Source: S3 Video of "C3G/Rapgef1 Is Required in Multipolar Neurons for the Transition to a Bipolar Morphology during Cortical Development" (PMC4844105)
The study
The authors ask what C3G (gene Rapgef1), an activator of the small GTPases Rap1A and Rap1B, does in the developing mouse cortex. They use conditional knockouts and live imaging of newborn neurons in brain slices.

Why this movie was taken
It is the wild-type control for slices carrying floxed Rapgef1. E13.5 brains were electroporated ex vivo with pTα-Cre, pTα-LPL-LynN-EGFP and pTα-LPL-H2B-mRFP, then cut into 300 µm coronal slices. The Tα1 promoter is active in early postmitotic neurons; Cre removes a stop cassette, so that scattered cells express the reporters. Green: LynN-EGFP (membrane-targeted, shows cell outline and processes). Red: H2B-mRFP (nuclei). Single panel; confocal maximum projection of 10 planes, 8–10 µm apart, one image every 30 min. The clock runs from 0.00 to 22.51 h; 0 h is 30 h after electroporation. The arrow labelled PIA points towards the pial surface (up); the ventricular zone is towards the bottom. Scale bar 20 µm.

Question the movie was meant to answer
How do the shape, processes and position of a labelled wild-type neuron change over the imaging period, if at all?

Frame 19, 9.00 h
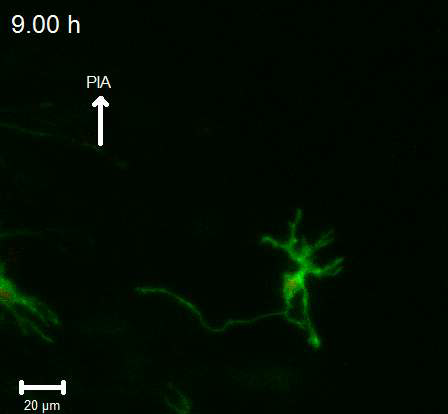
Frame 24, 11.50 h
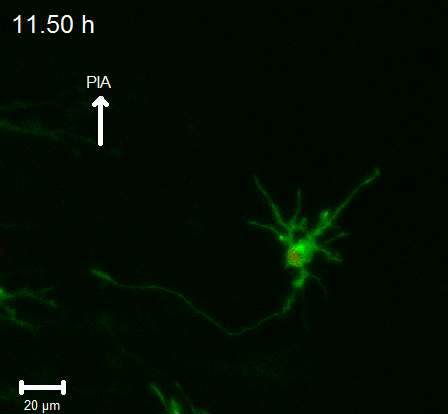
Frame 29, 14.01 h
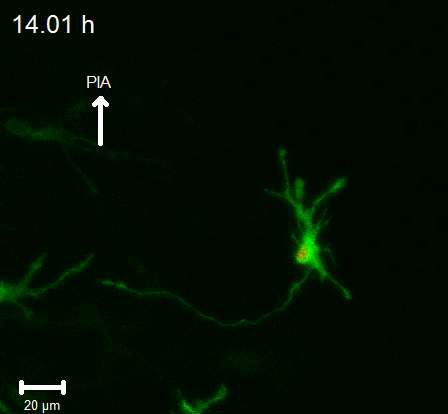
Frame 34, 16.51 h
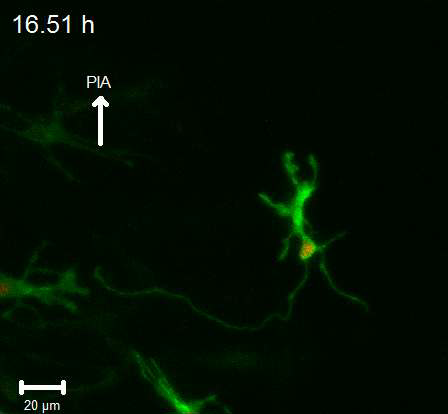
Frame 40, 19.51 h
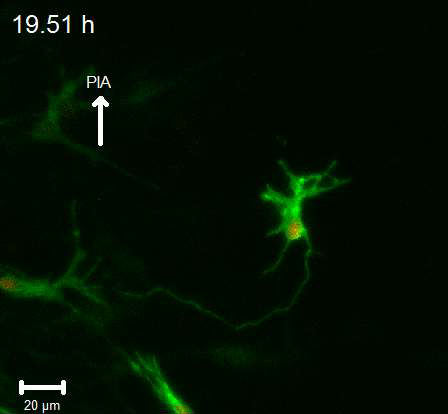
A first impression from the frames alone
Branches rooted ahead of the nucleus reach backward past it before nuclear jumps. Seen: at 9.5-10.5 h a branch leaves the trunk or branch point ahead of the H2B-mRFP nucleus, curves toward the ventricle alongside the soma and ends in a swelling; the nucleus jumps after 11 h. At 16.5 h another short branch hangs ventricle-ward from the neck ahead of the nucleus. At 17.0 h, with the nucleus jumped into that neck, it is about 25 µm long, roughly 10 µm longer than before. A fainter backward strand flanks the trunk at 18.5-19 h, before the 19.5-20 h move. The notes call these rear or flank branches, but two seem to arise in front of the nucleus. Inference: they could be struts that brace the trunk while the nucleus is pulled, or overflow as the nucleus displaces cytoplasm. Either way, some rear processes would be former front branches overtaken by the nucleus rather than new rear growth. Three events in one projected cell cannot establish a rule.

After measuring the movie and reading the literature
Nucleus catches up with backward-pointing front branches
In one migrating mouse cortical neuron, two of three forward jumps of the nucleus brought it level with or past the root of a backward-pointing side branch that had started in front of it, and one of those two branches probably lived on as a rear branch.

The tests this claim most needs, depth-resolved branch roots and unbroken tracking of each branch through a jump, cannot be run: the movie is a maximum projection with 8-10 µm z steps and 30 minutes between frames. What follows concerns one wild-type neuron.

A newborn cortical neuron builds a thick front trunk and its nucleus jumps into it. The nucleus made three jumps of about 12, 7 and 5 µm. Before 2 of 3, a branch rooted on the trunk 4-8 µm ahead of the nucleus ran backward past it with a clear dark gap from the soma: frames 20-23 and frame 34. The third strand has no resolvable root. The claimed 10 µm lengthening at 17 h is about 5 µm.

After jump 1 a very faint strand roots behind the nucleus and is soon lost. After jump 2 the root is level with the nucleus, and the probable successor is clearly behind it only after jump 3. So one of two branches probably became a lasting rear process. That is seen as a change of position; the identity of the branch is inferred.

Are such branches tied to jumps? Ahead-rooted strands appear in 5 of 12 frames leading up to jumps and 1 of 26 others (circular-shift p 0.05). This favours the first reader's timing, and corrects my first version, which treated strands in frames 13-18 as counterexamples; where detected, those do not route ahead. But it rests on two episodes, and flank strands of any root show no association (6/12 against 13/26). A lagging nucleus also leaves more neck on which to root, so the timing can arise passively.

The brace idea is untested and has evidence against it: the first branch thins before its jump, and the third jump lacks a confirmed branch. Overflow fits the second branch, which brightens and lengthens afterwards, but not the first. Event 2's sideways root shift and growth mean overtaking is not the whole story.

In the other movies 0 of 3 show an exact repeat. S1 leaves a level side branch behind but also shows a backward strand with no later jump; S2 is suggestive only; S4 is uncountable.

The paper does not describe this in the text read, Fig 7 or S8 Fig. The nearest work reviews nuclear entry into a neck dilation; what is left as new is the fate of branches on that neck. It is a modest lead, best tested by rapid, depth-resolved imaging of many cells.

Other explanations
1. Struts that brace the trunk before a jump, about 8%. For: ahead-rooted strands cluster before 2 of 3 jumps (p 0.03-0.05), with swollen tips. Against: two episodes only; jump 3 has no confirmed branch; one detection (frame 24) follows a jump; event 1's branch faded before its jump (median 73, 59, 46, 26 in frames 20-23); no adhesion, force or ablation data.
2. Cytoplasmic overflow, about 10%, may coexist. For: event 2's branch brightens and lengthens after the jump (60, 75, 104). Against: both branches preceded their jumps; event 1 faded.
3. Projection artefact, about 12%: the root lies at another depth. For: maximum projection, 8-10 µm z steps. Against: a dark gap with continuity only at the neck. Strong for event 3 and for the thin flank strand of frames 13-23.
4. Branch turnover between frames, about 10%: old front branch lost, new rear branch grown. For: event 1 is nearly invisible in frame 24. Against: similar path in frames 34 and 35.

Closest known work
Nearest: PMC5532600 (opened), review of the cytoplasmic dilation ahead of the nucleus, which the nucleus then enters in repeated cycles. Same: the nucleus replaces the neck region stepwise. What is left as new: side branches on that neck end up beside or behind the nucleus.
PMC7642122 (opened): interneuron leading processes form interstitial side branches; nucleokinesis measured. Differs: interneurons; backward orientation and overtaking not found in the passages read.
PMC4389351 (opened): multipolar excitatory neurons extend and retract processes, form an axon, then the remaining processes become a leading process. Differs: no front-to-rear conversion found.
PMC4231986 (opened): review of multipolar migration; processes in all directions.
PMC10538647 (opened): interneurons retract unselected branches; nucleus moves into the swelling.
PMC4844105: source paper (opened). Ten title/abstract searches cannot exclude an earlier description inside a paper or movie legend.

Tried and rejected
Skeleton detector: fires in frames 21, 25 and 34 but misses visible branches in 20, 22 and 23, so it gives no rate. It was replaced by a flank-profile detector with cheapest-path routing, which finds events 1 and 2 in all 5 frames but misses the weak strand in 38-39 and the narrow flank strand of 17-19.
Corrected from my first report: frames 13-14 are not counterexamples, because a check routes those strands level with or behind the nucleus; frames 25-26 root only about 1.5-3.5 µm ahead by detector values, so they are weak counterexamples. The new test leans towards a pre-jump association, which my first version argued against.
Phase correlation gave an 8 px sideways shift at 34->35; landmark matching gave 0-1 px for fixed landmarks, so it was axon deformation. S1 nuclear positions at frames 14-16 and 35 were not used.

